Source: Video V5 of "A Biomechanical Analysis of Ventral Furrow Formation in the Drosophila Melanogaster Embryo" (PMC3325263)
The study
The authors film living Drosophila embryos in cross-section during ventral furrow formation, digitise the cell movements, and compare wild type and mutants with a 2D computer model in which individual cell forces can be changed.

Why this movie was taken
It is the live recording of an armadillo (arm) mutant, made from germ-line clones (arm043A01). These embryos lack β-catenin, an essential component of the adherens junctions between epithelial cells; the mutant was chosen to explore cell-cell adhesion and the transmission of tension. The embryo carries Sqh-GFP (myosin II light chain), shown in greyscale. It is a single multi-photon transverse section, about 110 µm from the posterior end, dorsal side up and ventral side down. Cells form a ring around the central yolk, with apical surfaces facing outwards towards the vitelline membrane and basal surfaces facing inwards. Images were acquired every 45 s; no clock is printed in the frames shown, and whether each movie frame is one acquisition is not stated. Scale bar 20 µm. Text labels are printed on the frames.

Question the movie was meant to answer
How do the cells of the ventral side, and of the rest of the ring, change shape and position over time in an embryo without β-catenin?

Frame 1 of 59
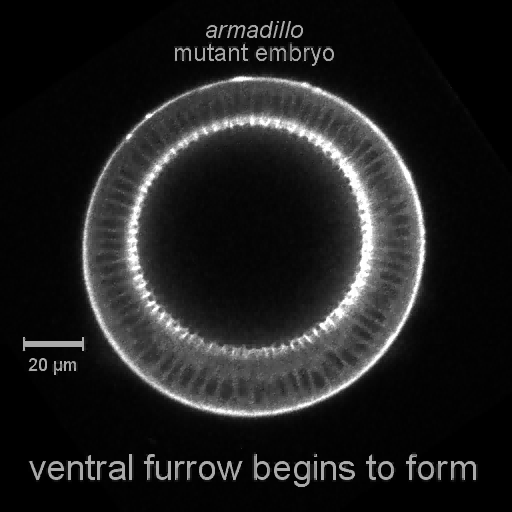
The blastoderm is still a continuous single-layered epithelium: tall cells stand side by side around the unlabelled yolk, and nuclei that exclude Sqh-GFP appear as dark ovals within them. Myosin II is concentrated at the cells' basal ends, in the bright beaded ring left by the actomyosin that drives cellularisation. That basal signal is weaker ventrally, where the layer is also thicker (roughly 20 µm, against about 15 µm dorsally). In wild type, ventral mesoderm precursors under Twist and Snail control lose basal myosin and gain it apically, so the dimmer ventral rim suggests that they have begun this switch. Apical accumulation can't be judged yet, because the vitelline membrane probably contributes to the bright outer line. The ventral surface is still smooth, with no indentation despite the "begins to form" label.

Normally, pulsed apical actomyosin contraction narrows these cells, and adherens junctions carry the tension from cell to cell. The cells then lengthen, shorten and become wedge-shaped as the sheet folds inward and lateral cells move ventrally. β-catenin links E-cadherin, through α-catenin, to actin. Without it, the experiment asks whether individually contractile cells can still bend the sheet, and whether the rest of the ring holds together when pulled.

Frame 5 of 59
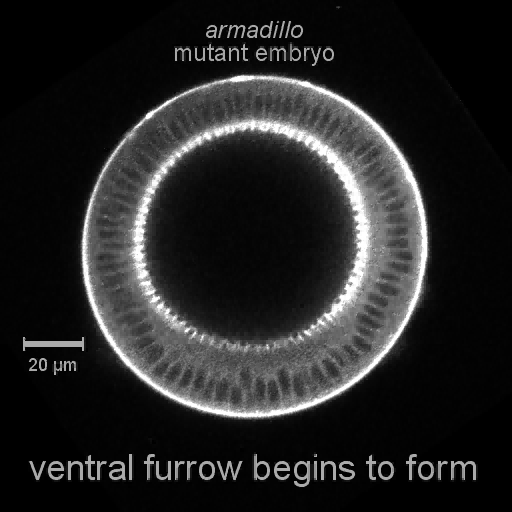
The cells are still lengthening around the whole ring, so their basal ends move into the yolk while the apical surfaces stay put. The basal myosin II ring advances inward steadily, by about 2 µm, and the layer deepens dorsally and laterally as well as ventrally. This is probably late cellularisation: new membrane is added as the myosin-rich front moves basally, enclosing more cytoplasm from around the yolk. Dorsal lengthening argues against ventral contraction as its cause. It also corrects my description of the basal ring as merely left over from cellularisation, since its front is apparently still advancing.

Basal myosin remains strong dorsally and laterally but has thinned further in the ventral cells, which fits continuing loss from the mesoderm precursors. A few ventral nuclei sit slightly deeper than their neighbours, but there is no clear apical narrowing or indentation. Without β-catenin the sheet still looks intact, but furrowing has not yet tested it.

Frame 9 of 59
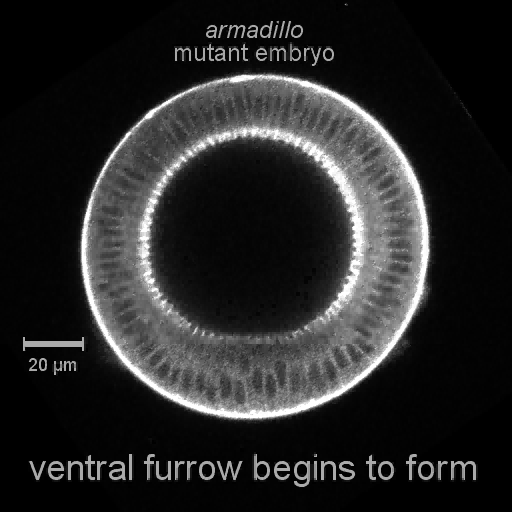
The cells keep elongating around the whole ring, and the ventral cells now begin to stand apart from the rest. The basal myosin II front advances another 2–3 µm into the yolk, dorsally as well as ventrally, which still fits late cellularisation. At the ventral midline, however, the basal boundary flattens from an arc into nearly a straight chord, so these cells reach slightly further inward than the ring's curvature would predict.

Their basal myosin fades to a faint, broken row while dorsal and lateral cells keep strong signal, which strengthens the case for mesoderm-specific loss. Ventral nuclei also become more unevenly staggered, with a few lying deeper than their neighbours. In wild type, basal nuclear movement and cell lengthening accompany apical constriction, so this may be its uneven onset. Basal relaxation or continued cellularisation could also contribute. The apical outline remains smooth, so no furrow has formed, and tissue cohesion without β-catenin remains largely untested.

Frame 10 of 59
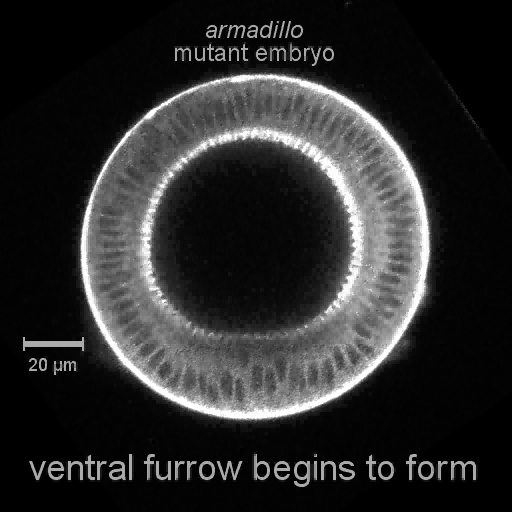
The ventral cells keep separating from the rest of the ring, though only by a little in this short step. The myosin II front moves inward by roughly half a micrometre to one micrometre around much of the ring, in the same direction as before, so late cellularisation probably continues. Under the ventral midline the basal boundary flattens further and is now far less curved than the rest of the ring. This supports extra lengthening or basal relaxation in the mesoderm precursors, although one small step cannot separate the two.

The clearest feature is still the difference in basal myosin between cell populations. Dorsal and lateral cells keep a dense basal band, whereas on both ventrolateral flanks it drops off quickly to the faint, broken row under the mesoderm precursors. This fits a boundary in cell fate more than general fading of Sqh-GFP.

Ventral nuclei remain staggered, with no convincing new basal shift. The apical outline stays smooth, so apical constriction has not visibly bent the sheet, and its cohesion without β-catenin is still untested.

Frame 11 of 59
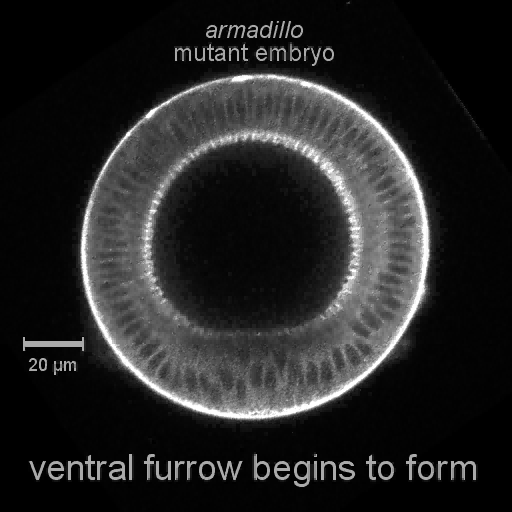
The ventral cells now lengthen more than the rest of the ring. Their basal boundary moves inward by about 1 µm and flattens further, to nearly a straight chord under the midline, while the dorsal front advances less and the lateral fronts barely move. Continued cellularisation could explain the dorsal advance, but the ventral excess suggests an added process specific to the mesoderm precursors.

Basal myosin II is now only a faint trace ventrally. It also looks dimmer dorsally and laterally, but the whole image has dimmed, so that need not be real loss there. Against this dimming, a grainy patch of signal stands out just inside the apical outline at the ventral midline. It may be early apical myosin accumulation, which in wild type drives constriction and cell lengthening. The apical outline stays smooth, so any such contraction has not yet bent the sheet.

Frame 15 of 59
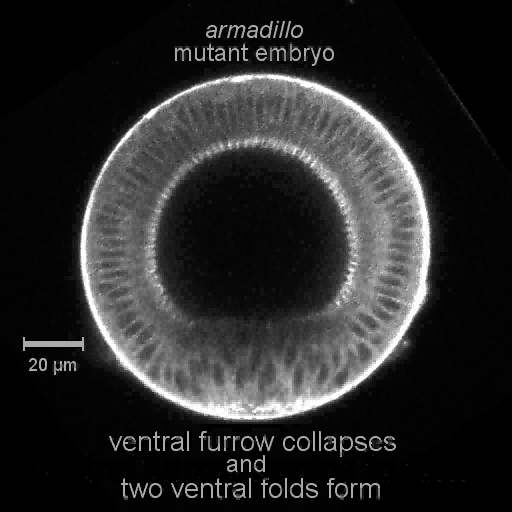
The mesoderm precursors have now clearly switched myosin II to their apical ends. The grainy midline patch grows into a broad row of bright clumps just inside the ventral outline, while the last basal trace almost vanishes beneath it. This confirms early apical accumulation.

The ventral cells lengthen by about 2–3 µm, mostly in the first half of the interval, against roughly 2 µm dorsally and 1 µm laterally. Ventral nuclei become more scattered in depth. Apical contraction probably displaces cytoplasm and nuclei basally, with basal relaxation making room, so some elongation proceeds without β-catenin.

The contraction is not gathering the sheet, however. The row spreads along the surface instead of narrowing, and lateral ectoderm cells hardly move ventrally. In the wild-type companion movie the ventral surface pulls off the envelope within a few frames of apical myosin appearing; here the clumps lie only slightly inside the outline and no furrow opens. In other work on weakened junctions, apical myosin networks tear away and contract apart from their neighbours (PMC7054018). The clumps fit that, but one section cannot show whether the network is broken.

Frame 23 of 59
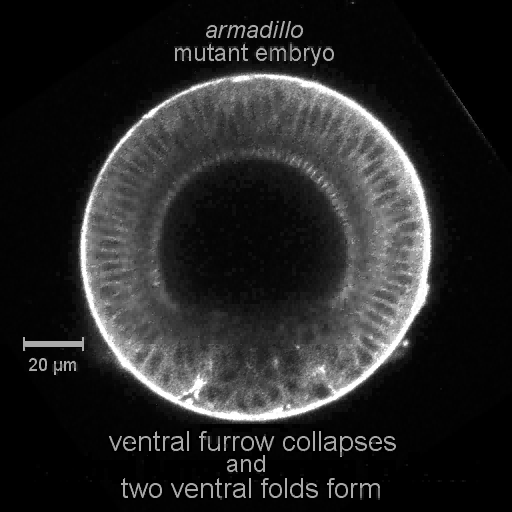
The contractile apical zone has split in two, leaving relaxed-looking cells at the ventral midline. The myosin II row first breaks up, then a gap opens at the midline while signal gathers in a cluster on each side. By the end the clusters lie about 40 µm apart. One has condensed into a branched streak reaching inward from the surface, the start of a fold; the other is more diffuse and patchy.

Between them, midline nuclei are rounder and several sit close to the surface, so these cells have apparently lost their constriction. Without β-catenin, contraction probably tore weak cell contacts and the two halves recoiled outward. Local myosin loss with new lateral recruitment could also contribute. This makes a failed mechanical link more likely than the last note could show.

Dorsal cells lengthen by roughly 4–5 µm, lateral cells much less, and their basal myosin fades, probably as cellularisation finishes. The straight brightness step across the ventral cells is an imaging seam, not a tissue boundary.

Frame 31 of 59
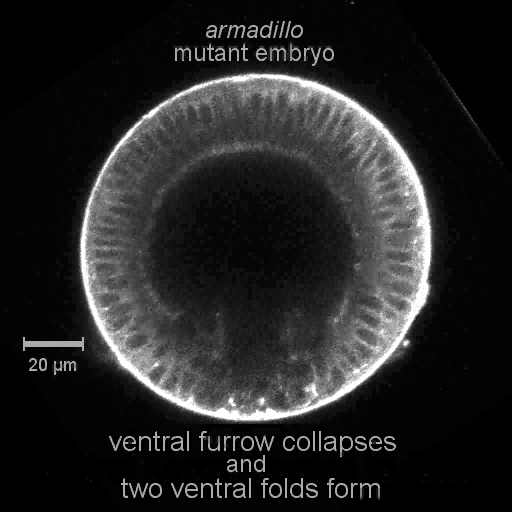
The mesoderm now moves inward as two separate groups while the ectoderm closes in from both flanks. Both apical myosin II clusters lose their bright connection to the surface, become inward-reaching streaks roughly 15–30 µm deep, and draw together from about 40 to 22–24 µm apart. The advance is fastest early; the streaks then stall and dim. They probably mark apical membranes buried in the two folds, so the more diffuse cluster also became a fold, although individual ingression is possible where cell outlines are lost.

Ventrolateral ectoderm nuclei shift about 7–11 µm toward the midline, after moving only 1–2 µm while the mesoderm first contracted and split. Dorsal and lateral cells shorten by 2–3 µm as the yolk space widens. In snail mutants, ectoderm shortens and moves ventrally even without mesoderm invagination (PMC8896829), so pushing from the flanks may carry these cells inward without β-catenin; pulling through residual adhesion is the alternative.

New bright myosin clumps appear apically at and beside the midline. The midline relaxation I described was therefore not a lasting loss of contractility, unless other cells have replaced those there.

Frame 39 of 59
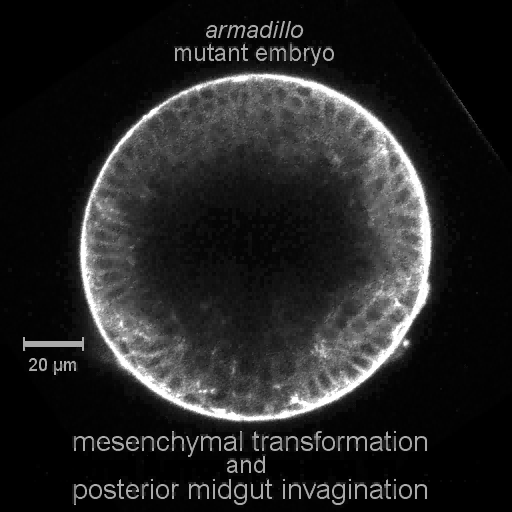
Two tissues now change for probably different reasons. Dorsally, the basal myosin II band first brightens, then turns beaded, breaks up and disappears, and small round nuclei in several tiers replace the columns. The wild-type companion movie shows the same sequence just before its midgut pocket appears, so this is probably normal posterior midgut movement carrying tilted cells into the plane, not loss of β-catenin. No invagination is visible here yet.

The ventrolateral ectoderm does depart from wild type, whose flanks stay columnar at that stage. On one flank, tall cells give way to bright, rounded myosin outlines and then to nuclei stacked two or three deep. The other flank develops a similar but smaller patch a few frames later and stays more radial. Matching patches on both sides suggest a patterned event such as mitotic rounding, with poor adhesion perhaps exaggerating it; tilted or slipping cells could also contribute. The ectoderm is still moving ventrally as this starts.

Ventrally, the two buried streaks fade and the inner cells lose recognisable outlines, as expected if mesoderm is becoming mesenchymal. Myosin clumps persist beside the midline, so some contractile cells are still at the surface.

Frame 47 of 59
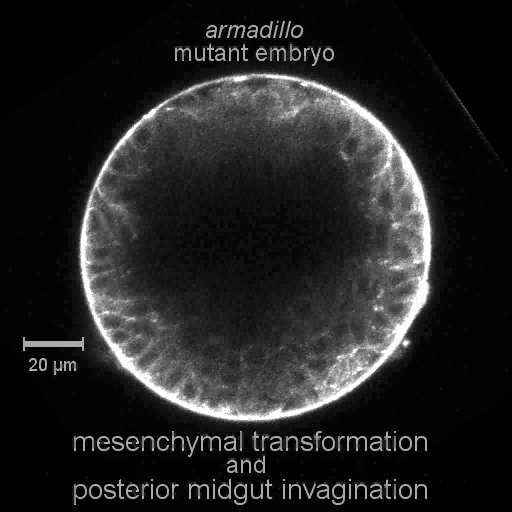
The posterior midgut primordium now probably passes through the section dorsally. Myosin II first gathers as clumps beneath the dorsal surface, then as a band that pulls away from the outer envelope, leaving a lens-shaped gap. The wild-type companion movie makes the same transition. Rounded cells later fill much of this gap, and bright boundaries lie up to about 13 µm deep. This fits an apically contractile midgut cup carried anteriorly by germ-band extension; the rounded cells could be pole cells, which travel with it in wild type. Axial flow means these aren't necessarily the same cells bending in place.

Ventrally, the inner cells form a loose layer of round nuclei across the midline, as expected of mesenchymal mesoderm, and most surface myosin clumps fade.

Both ventrolateral flanks recover much of their order. The stacked, rounded cells give way to a single surface row of oval nuclei, shorter than the original columns, with looser cells beneath. The disorder there was therefore temporary, which favours a passing mitotic group or axial flow over lasting loss of epithelial shape. Late in the interval a new ventrolateral cluster gains bright, rounded myosin outlines, perhaps another such group.

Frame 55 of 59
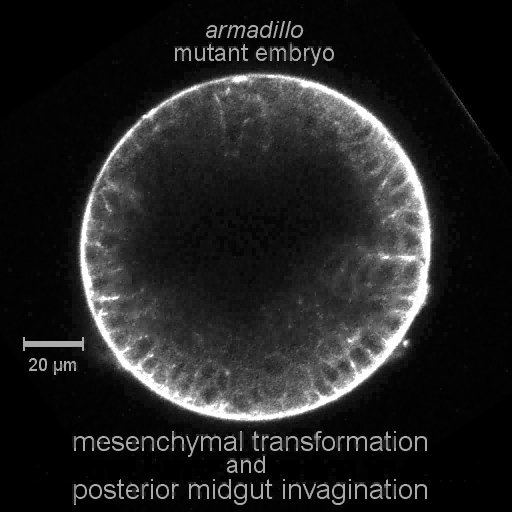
The posterior midgut primordium now forms an obvious dorsal pocket. Its myosin II-lined surface, a shallow basin about 48 µm wide, deepens to roughly 25 µm and narrows to about 15 µm. Most narrowing happens early, when the lining is nearly continuous from wall to wall. The flat floor then gives way to two limbs: one wall curls into a narrow U, with a bright strand rising beside it, and the other descends separately as its signal fades. The floor may be bulging or splitting, or a tilted cup with cells inside may be passing through the section. Enough cohesion apparently remains to fold a contractile sheet here, but this plane cannot show that the sheet stays intact. Residual junction function or attachment by other means could help; in wild type, part of this tissue holds to the vitelline membrane by integrins (PMC7054018).

The ventrolateral cluster with rounded myosin outlines dims and is replaced by a neat row of columnar cells, another temporary loss of order.

Faint cells persist inside the surface layer, reaching higher on one flank, probably mesoderm spreading unevenly. Just above them, one radial boundary stays myosin-rich, possibly a tense cell interface or small fold. The ventral midline remains poorly ordered.

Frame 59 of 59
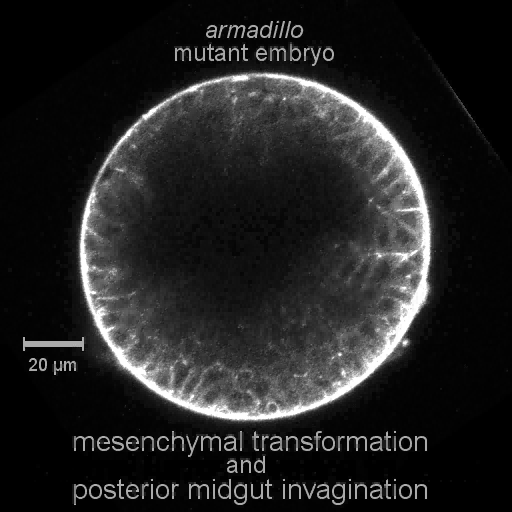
The ectoderm is still rearranging, and on one ventrolateral flank it loses its order again. The columnar row and the cells just beneath it briefly gain bright, rounded myosin II outlines around swollen cells, and small, poorly bounded cells follow. Earlier patches of this kind recovered, so rounding for division or axial flow may explain this one too, but the movie ends before recovery could be seen, and weak adhesion remains possible. A tiny myosin ring near the ventral midline, seen only at the end, might be a cytokinetic ring or a shed fragment.

Laterally, the myosin-rich boundary persists and ends forked at the surface, with faint elongated cells lying across its deeper side. That arrangement favours a fold over a single tense interface, so some inner cells I called mesoderm may be its wall. A second bright boundary appears just dorsal to it.

The midgut pocket's two limbs fade, probably as it deepens or is carried out of the section. Without β-catenin, then, cells still contract and internalise, but the epithelium is irregular.

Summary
Twist and Snail normally make mesoderm cells contract apically through myosin II, while β-catenin-based junctions carry the tension between cells. If each frame is one 45 s acquisition, the movie lasts about 43 minutes.

In frames 1–10 (about 0–7 min), all cells lengthen as the basal myosin front moves inward, probably completing cellularisation, while ventral cells selectively lose basal myosin and their basal boundary flattens. By frame 15 (about 10 min) ventral myosin is apical and clumped, but the row spreads instead of narrowing. By frame 23 (about 16 min) it has split into clusters about 40 µm apart, leaving rounder midline cells; weak contacts probably failed under tension. By frame 31 (about 22 min) both clusters have become inward streaks and drawn closer, while the ectoderm shifts ventrally on both flanks.

By frame 39 (about 28 min) dorsal columns are replaced by tiers of round cells, as in wild type, and ventrolateral patches are disordered, which wild type does not show at that stage. In frames 47–59 (about 34–43 min) those flanks largely recover a single surface row, internalised cells look mesenchymal, and a dorsal pocket, probably posterior midgut, deepens. Disorder returns on one flank at the end.

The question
Partly answered. Without β-catenin, ventral cells still lengthen and accumulate apical myosin (frames 10–15), but contraction does not hold as one midline furrow: it splits into two lateral groups (frame 23), which move inward separately (frame 31) and lose epithelial order (frames 39–47). Lateral ectoderm moves only 1–2 µm ventrally while the mesoderm contracts and splits, then about 7–11 µm on each ventrolateral side in frames 23–31. Dorsal and lateral cells first lengthen, the dorsal layer from about 15 to 27 µm by frame 23. Lateral cells then shorten, with passing disorder on both flanks, while dorsal cells are replaced in this section by the apparent midgut pocket (frames 39–59).

Apical narrowing, contact rupture and individual cell paths are not resolved. Axial flow complicates later frames. The companion wild-type movie is one embryo and ends as its midgut pocket forms, so late defects have no control, and one mutant cannot isolate adhesion's role.

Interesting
1. The ectoderm converges ventrally only after the furrow has failed (frames 23–31). In snail mutants it also shortens and moves ventrally without mesoderm invagination (PMC8896829), so it may push the two mesoderm groups inward. High confidence in the delay within this embryo, low in the cause. Test: block ectodermal movement in arm mutants and ask whether the two groups still internalise.

2. The presumed midgut pocket narrows and reaches about 25 µm deep although the ventral furrow fails, but its floor resolves into two limbs after frame 51. Residual function of the mutant protein, paternal rescue in female embryos or attachment to the vitelline membrane could help it fold; the limbs could be a split floor or a tilted cup. Moderate confidence in the pocket, low in the cause. Test: genotype embryos, stain Armadillo and E-cadherin, and image the pocket in 3D.

3. Radial, myosin-rich lines appear laterally (frames 55–59), one forked at the surface. They could be small folds, tense interfaces or edges of mitotic groups. Moderate confidence they are real, low on identity. Test: membrane and histone markers in 3D, then ablation of the lines.

